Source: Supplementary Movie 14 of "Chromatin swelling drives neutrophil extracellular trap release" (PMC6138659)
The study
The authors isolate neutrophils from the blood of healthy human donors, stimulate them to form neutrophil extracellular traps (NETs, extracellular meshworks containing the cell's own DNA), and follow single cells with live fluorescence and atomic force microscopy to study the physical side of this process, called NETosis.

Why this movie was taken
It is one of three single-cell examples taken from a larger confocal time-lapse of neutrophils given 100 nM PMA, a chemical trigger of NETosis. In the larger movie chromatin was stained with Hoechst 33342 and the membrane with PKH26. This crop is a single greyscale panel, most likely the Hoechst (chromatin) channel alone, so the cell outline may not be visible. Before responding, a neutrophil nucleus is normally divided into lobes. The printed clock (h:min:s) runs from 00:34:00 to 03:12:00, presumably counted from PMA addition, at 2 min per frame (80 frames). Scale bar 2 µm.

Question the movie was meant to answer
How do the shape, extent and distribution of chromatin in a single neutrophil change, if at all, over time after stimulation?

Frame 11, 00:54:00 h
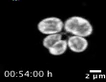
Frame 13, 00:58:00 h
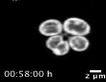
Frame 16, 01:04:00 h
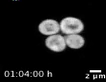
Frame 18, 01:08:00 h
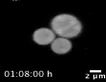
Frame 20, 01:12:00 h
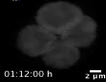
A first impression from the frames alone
The lobe cluster appears to turn by roughly 40 degrees in one direction just before the lobes swell. At 01:04 four lobes form a square. By 01:08 the three visible bodies, and by 01:12 the four swollen lobes, form a diamond. If each lobe keeps its neighbours, several pairwise lines between lobe centres all turn the same way by about 40 to 45 degrees (estimated by eye). Most of the turn falls between 01:06 and 01:08. The notes record only 'rapid repositioning', and earlier movements were mostly shifts and packing. A coherent turn of a multi-lobed nucleus in a cell that is otherwise still would need a torque or a sudden release of asymmetric anchoring. Its timing suggests cytoskeletal tethers on the nucleus fail just before the lamina does. The link is inference. Lobe identity across the 2 min gaps is assumed, and two lobes overlap at 01:08.

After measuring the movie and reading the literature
Nucleus lobes reshuffle before chromatin swelling, one cell
Just before its DNA swells, the four-part nucleus of one neutrophil goes from a square to a diamond layout while the cell outline stays still, but a second recording of the same cell shows one part dropping out of view first, so a simple turn of the whole nucleus is not shown.

In this one neutrophil, within a few minutes before the chromatin swells, the four visible lobes go from a square to a diamond. The uncropped field of the same cell, Movie 1, shows the same start and end. Registration puts the two layouts 45 degrees apart, counterclockwise on screen (r 0.93, against 0.85 for the opposite sense and 0.70 for none). If neighbours are kept, the lobe centres fit a 33 to 41 degree turn closely. The cell outline does not turn, though the same measurement recovers a synthetic 40 degree turn. So the nucleus rearranges inside a still cell.

Whether it turns as a unit could not be decided. The needed test, following each lobe in depth at seconds resolution, cannot be done on these files, and lobe area and brightness do not restore identities: area leans slightly to the turn, brightness to a swap of the lower lobes. The best clue against a simple turn comes from Movie 1, which carries a different exposure at the printed time 01:06. One lobe is missing from the plane, total signal drops by 23 percent, and the other three have not turned (0.6 degrees from Movie 1's previous frame). Its place in the sequence is inferred, and the dim central blob that may be the missing lobe is seen by eye only. By 01:08 two lobes overlap. A turn in that last interval remains possible: the endpoint fit is very good, and a slow drift of about 15 degrees in the same sense came first.

Other cells do not clearly repeat it: 0 of 4 measured across the start of swelling. Three stay within about 9 degrees; a folding cell gives a poorly matched 15 to 24 degrees in the same sense. A fifth was measured only before swelling. Only one of these has separate lobes, and it reopens in nearly its old orientation, so the control is thin.

The source paper pictures this very rearrangement in Fig. 2d without comment. It reports lamin B1 tearing and lobes merging near this moment and tubulin dots vanishing around the start of swelling. That is compatible with lost anchoring, but no movie here tests it. Other figures, including the velocity maps of Fig. 6a, were not viewed, and a key cytoskeleton paper was not available.

Verdict: a real rearrangement in one cell, best read as three-dimensional repacking. A coherent turn is possible but unproven; tether failure is untested.

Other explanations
1. Coherent turn of the whole cluster in the last interval, perhaps after or with a tilt, about 30%. For: registration 45 deg, least displacement, 2.3 px endpoint residual, prior same-sense drift, outline still. Against: three lobes unturned while the fourth is missing; 0 of 4 sister cells show a clear turn; identities lost in the overlap. Any square-to-diamond change partly favours this fit.
2. The two lower lobes exchange places, about 8% as a distinct outcome. For: signal ranks it 1-2 of 24. Against: 19-21 px departure from rigid motion and more displacement; area no better than for the turn.
3. Whole cell or stage turn, under 2%: outline and neighbours do not turn.
4. Cytoskeletal tethers failing just before the lamina, as the cause of any movement: untested. No tubulin, actin or lamin signal here. The paper reports, in fixed cells, tubulin dots vanishing around the start of swelling, which is compatible only.

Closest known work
Nearest, opened: PMC6138659, the source, which pictures this rearrangement in Fig. 2d without comment. What is left as new is only the measurement in one cell: endpoints 33-45 deg apart, outline still, one lobe missing from the plane part-way.
PMC8019731 (opened): microtubules and dynein reshape neutrophil nuclei during H. pylori infection; says microtubule force is used for nuclear rotation and positioning where nuclei are rigid, but neutrophils lose lamin A/C and essential LINC components. Different stimulus; no lobe turn in NETosis in the passages read. It weakens a LINC-tether account.
PMC5423591 (opened): live confocal imaging of PMA NETosis; no lobe turn in the passages returned.
PMC7132277 (cytoskeleton disassembly in NETosis): tried, not in the open collection, so the most relevant live-imaging study is unread. PMC7502743: listing only.
None of the titles and openings returned by my searches reported a lobe-cluster turn before swelling.

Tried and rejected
Whole-cell rotation. Lobe identity by size or brightness: undecided. Watershed sizes and seeded watershed for crop frames 14-16 failed and were not used. Scale fit between crop and Movie 1 crashed, so cross-file angles carry no weight. The central blob could not be isolated by measurement. Withdrawn after re-checking: the lower-right lobe moving against the turn; within Movie 1 that is mostly a shared shift. The same-clock mismatch also occurs in Movie 13 (its frame 15 matches Movie 1 frame 14, r 0.959, better than frame 15, r 0.826); cause unknown.

